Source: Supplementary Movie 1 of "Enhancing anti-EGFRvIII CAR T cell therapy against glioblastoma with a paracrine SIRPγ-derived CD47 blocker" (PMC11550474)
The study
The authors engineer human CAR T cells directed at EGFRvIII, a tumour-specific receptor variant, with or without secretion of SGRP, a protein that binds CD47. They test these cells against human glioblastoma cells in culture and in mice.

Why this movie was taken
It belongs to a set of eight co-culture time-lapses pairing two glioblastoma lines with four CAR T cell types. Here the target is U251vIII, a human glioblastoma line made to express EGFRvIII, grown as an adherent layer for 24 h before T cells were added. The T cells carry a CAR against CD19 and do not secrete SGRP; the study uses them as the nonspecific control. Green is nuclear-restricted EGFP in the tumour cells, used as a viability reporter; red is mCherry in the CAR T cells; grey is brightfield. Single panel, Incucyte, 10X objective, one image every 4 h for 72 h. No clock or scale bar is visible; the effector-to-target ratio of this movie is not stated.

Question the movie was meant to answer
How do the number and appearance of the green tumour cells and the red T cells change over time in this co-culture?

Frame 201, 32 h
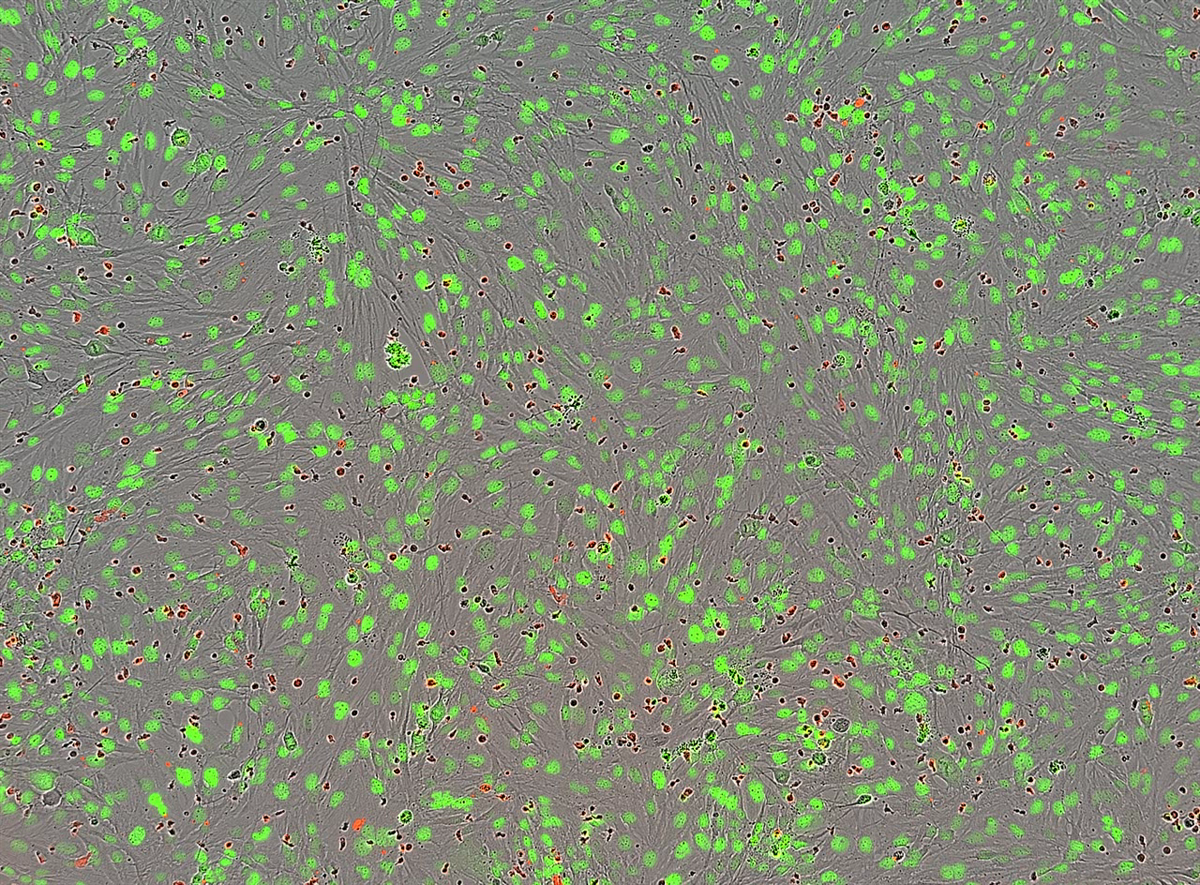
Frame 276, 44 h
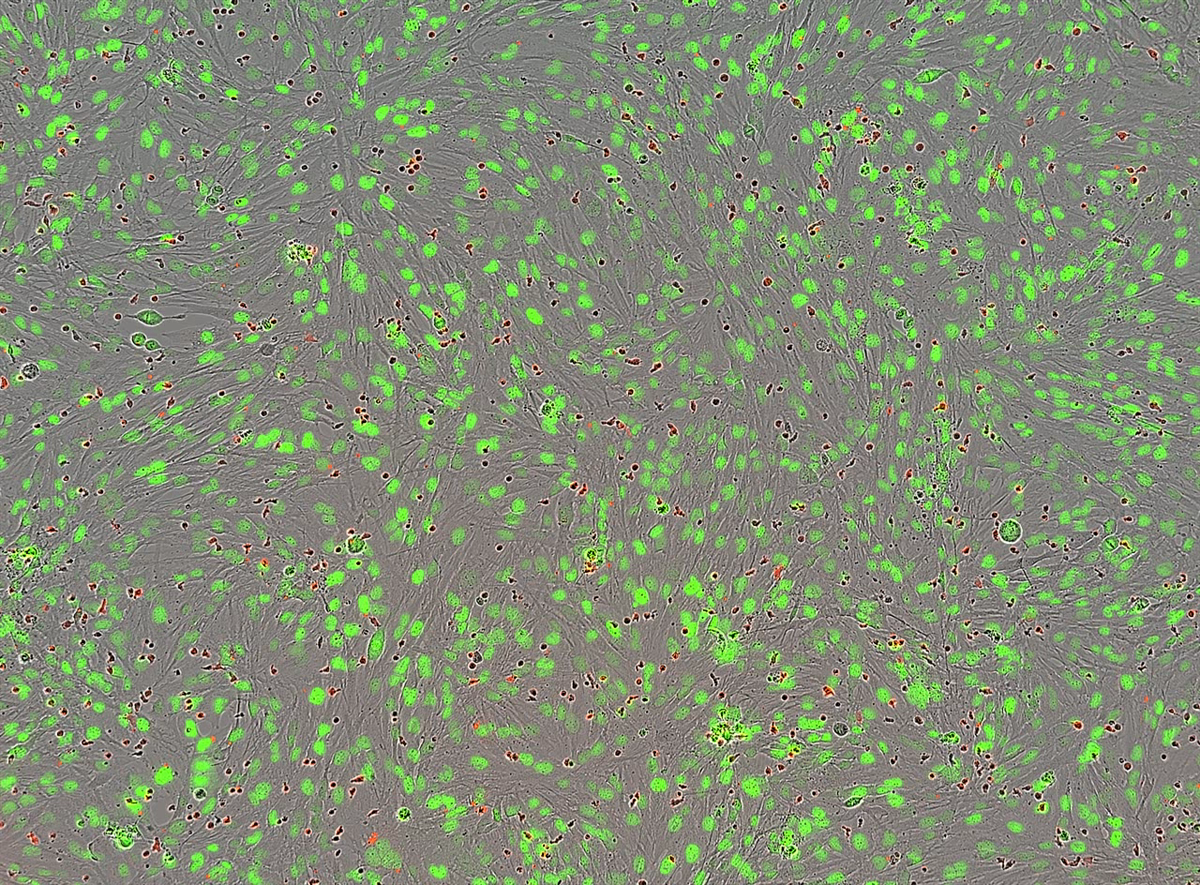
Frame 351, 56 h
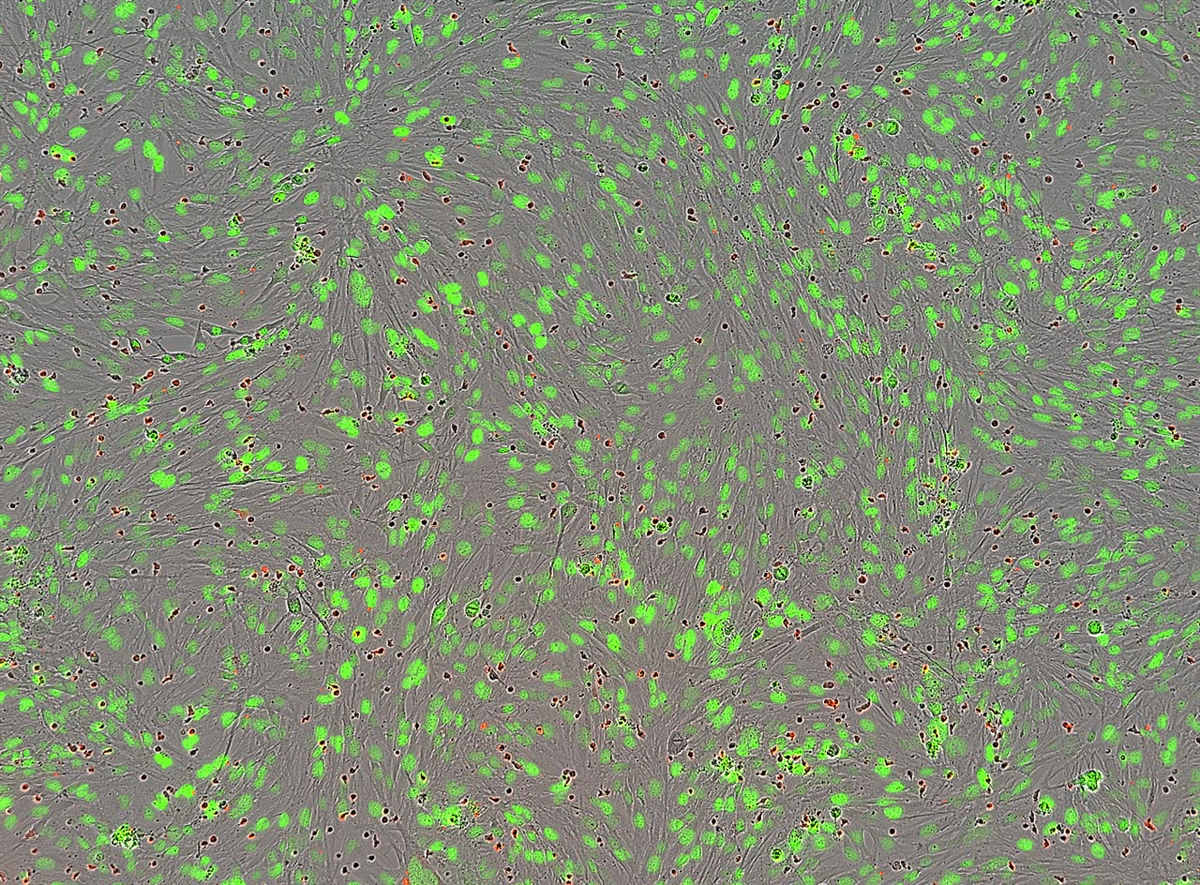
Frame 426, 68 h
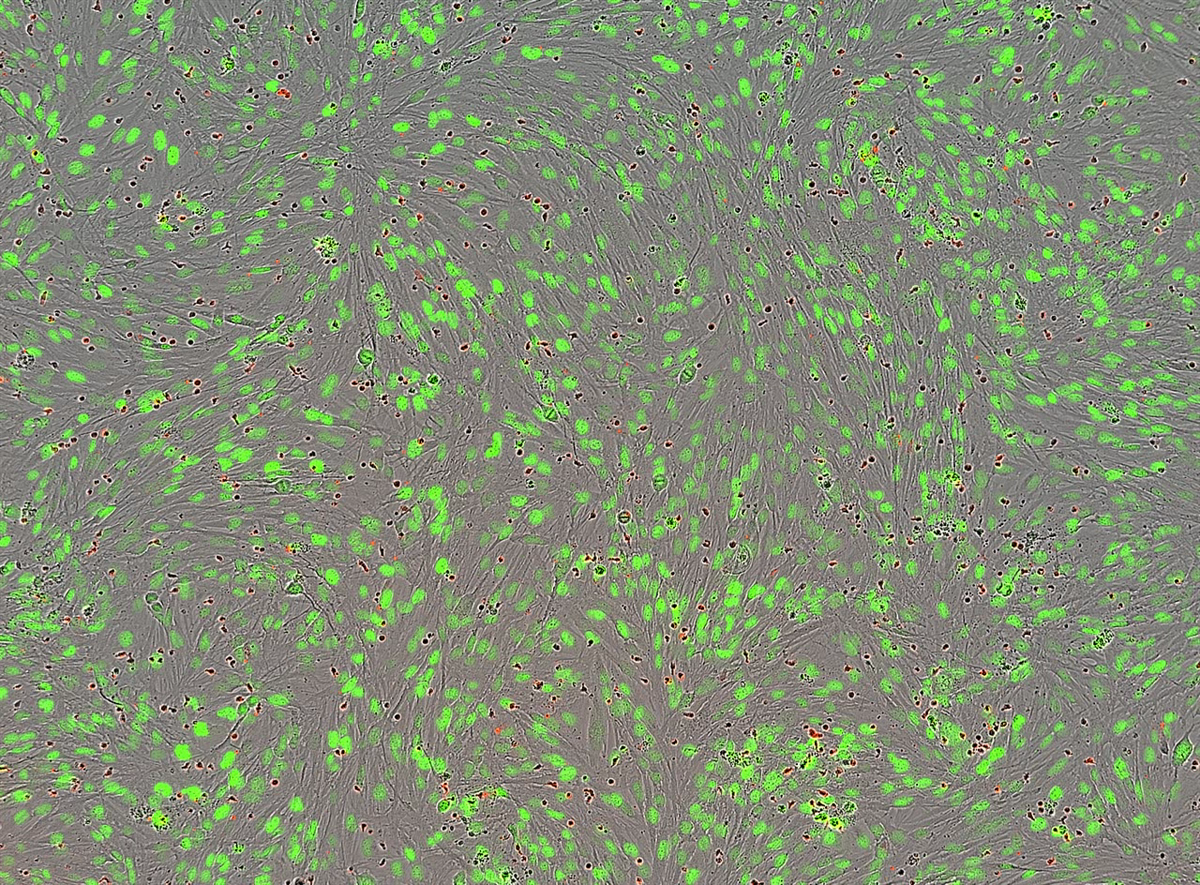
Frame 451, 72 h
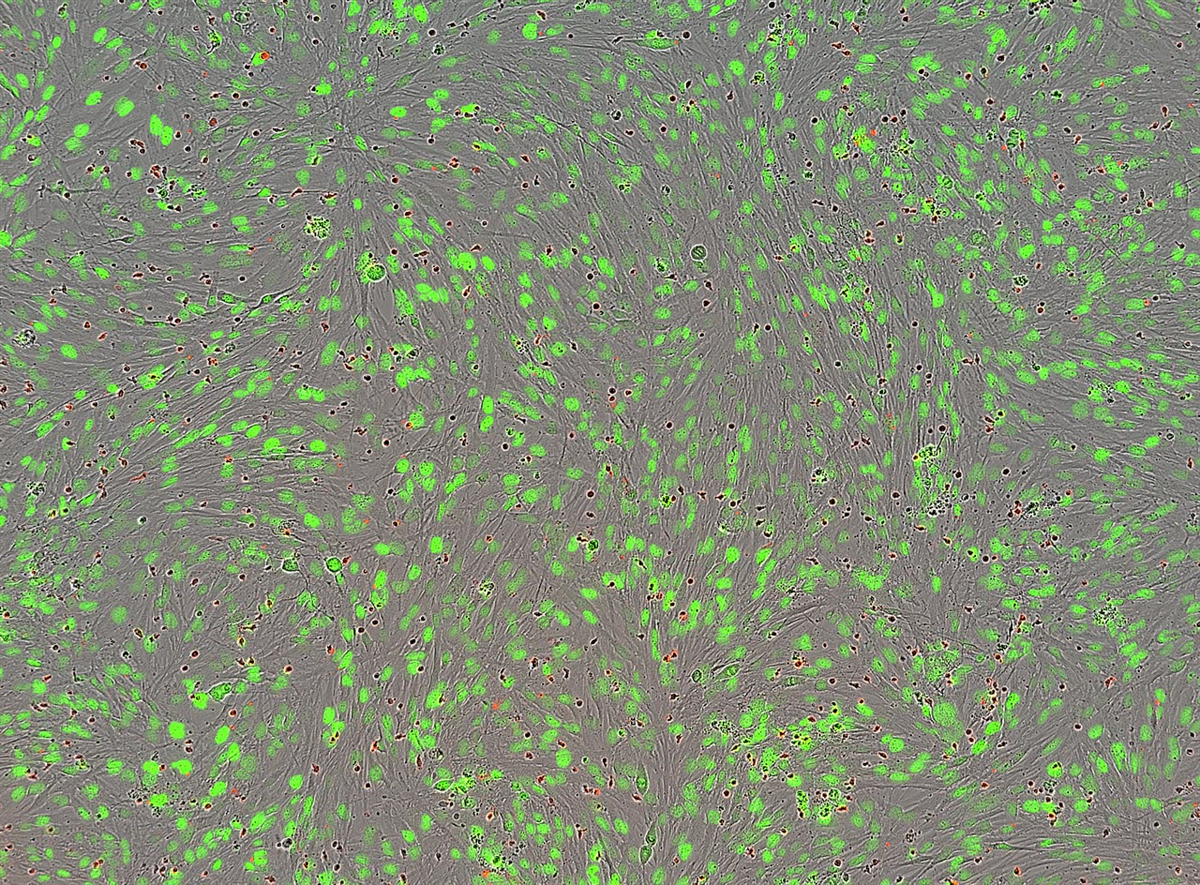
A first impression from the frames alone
Giant tumour cells that round and bleb are followed by spread cells with lobed or multiple nuclei. Seen: a spread giant cell at 28 h is a mass of EGFP-containing blebs at 32 h, and a large lobed nucleus lies at the site by 36 h. Similar sequences occur elsewhere, once with T cells touching the rounded cell. Established: multinucleation in other tumour lines can follow division without cytokinesis. Inference: these are failed divisions, mitotic slippage or recovery from near-death blebbing (anastasis-like), not kills. It matters for scoring, because blebbed shapes in single images would overcount death, and the survivors would become more polyploid.

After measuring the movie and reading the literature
Some giant tumour cells round up, then re-spread
In wells where T cells should not kill, a few very large glioblastoma cells round up or bleb and then flatten again with a lobed nucleus, which looks like abnormal division of already giant cells, but about as many of the ones followed faded, died or were lost.

What could not be tested comes first: there is no membrane, chromatin or caspase label, no tumour-only movie, and images are 4 h apart. Failed division is therefore an inference.

The pictures support part of the finding. I followed eight giant rounding or blebbing events in this movie, hand-picked and so not a rate. Two clearly re-spread with lobed nuclei, one probably did, and five did not: one became debris, three faded and one was lost. At the lower right, a lobed giant nucleus at 48-52 h is a blebbed cell at 56 h and one lobed nucleus again at 60-68 h, although its summed green stays about 30% lower. At a site the first reader did not list, two touching nuclei become one round EGFP-filled cell and then a lobed mass that draws into two. The left-third site is probable, because a second giant and a lobed cluster lie close. The right-hand cell touched by T cells stays round for two frames and then fades. A lower-left giant becomes debris. So 'not kills' is too strong as a general statement.

Movie 2, another nonspecific-CAR well of the same line, shows three chosen clear cases, and also one rounded giant that turns to debris. Movie 5 gives one plausible case and one cell that stays round for 16 h. Killing wells could not test recovery.

The best reading is abnormal mitosis of already giant cells, about 75% for the re-spreading cases, with lack of separation about 55%. EGFP filling the round cell fits an opened nuclear envelope, and smaller neighbours show ordinary mitoses. Against it, some large nuclei seem to divide in two, and some lobed masses could be daughters. Anastasis is neither supported nor excluded. The number of compact giant nuclei shows no convincing rise.

The paper scores green area or count and plots mean confluence; its text and supplements, searched by keyword, do not discuss giant cells. The image of Supplementary Fig. 2 was not viewed. Multinucleation through division without cytokinesis is known in untreated sarcoma lines, restitution endomitosis in ovarian organoids, and giant cells in untreated U-251 cultures. Only the setting is new.

One side finding deserves a correction: the Movie 4 and Movie 6 files are identical in all 19 time points and show killing, unlike the U251 curves of Fig. 2b.

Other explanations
(1) Completed division into two giant or multipolar daughters: about 20% for the re-spreading cases; possible for E, A and Movie 2 x996, unlikely for D. For: x548,y636 here and x924,y509 in Movie 2 look like two-cell divisions.
(2) Recovery from near-death blebbing (anastasis): about 5-10%; D and A were blebbed and D lost green. No caspase readout, so neither supported nor excluded.
(3) The blebbed cell dies and a neighbour moves in: about 5% for D and E, 20-25% for A. Death itself is what C shows.
(4) T-cell attack as the general cause: unlikely, not excluded. Green objects rise 605 to 788 here, 555 to 928 in Movie 2 and 619 to 813 in Movie 5, and fall 555 to 57 in Movie 3 and 509 to 62 in Movie 4. But the count here slips from 809 to 788 and in Movie 5 from 932 to 813 late on, and T cells touch B. B may be a rare kill or a long mitotic arrest.
(5) Fusion: could form multinucleate cells, not needed for rounding.
(6) Focus, splice or overlay artefact: rejected; halo, shape and green change in one cell while neighbours stay sharp, and mean brightfield is stable.

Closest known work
NEAREST, PMC2669054 (opened, passages): 15-min video of untreated myxofibrosarcoma lines; most multinucleate cells arise by division without cytokinesis, and multinucleate cells are often Ki-67 positive. Same: multinucleation through a mitosis-like stage. Differs: sarcoma, dense sampling, starting mainly from mononuclear cells, no T cells.
PMC9957731 (opened, passages): ovarian cancer organoids; restitution multipolar endomitosis gives pleomorphic, fragmented nuclei in giant cells. Same end shape; different tumour and labels.
PMC9865596 (opened, passages): U-251, U-87, LN-229; non-irradiated U-251 hold a few giant/multinucleated cells, described as slow-cycling. Same parental line; the passages read do not follow their divisions.
PMC6721694 (abstract opening only): polyploid cells after heat stress, live imaging. PMC5745881 (abstract opening only): survivin and chromosomal instability in glioma lines. PMC6170572 (abstract opening only): anastasis review.
LEFT AS NEW: only the setting, an example in U251-family cells within a CAR T killing assay. Five answered searches gave no report of it; this is weak evidence of absence.

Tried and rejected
A texture-times-green score found sites A-E but also dead clumps, debris and normal mitoses, so it served to find sites, not to count. Forward strips of large nuclei lost many cells by drift: no rate. The giant-nucleus fraction (0.5-1.5% here, 1.1-1.9% in Movie 2) requires compact objects and so misses lobed ones; it shows no convincing rise in polyploidy (3, 8, 12, 9 objects at 0, 24, 48, 72 h here), so 'survivors become more polyploid' is not supported by count.
Movie 5: x763,y285 stays round 12-28 h, no recovery seen; x504,y302 is multinucleate 8-12 h, round 16 h, dense and elongated 20 h, with a lobed mass nearby at 24 h, plausible only; x777,y385 was a misread coordinate. Movie 2: x639,y360 (label partly hidden) was round at 28 h and debris-like from 32 h, against general recovery.
Reading the faint patches (B and two others) as surviving micronucleated cells was not adopted; EGFP fades and death is as likely.
Correction to the first draft: it counted Movie 5 as a repeat and gave no event total.

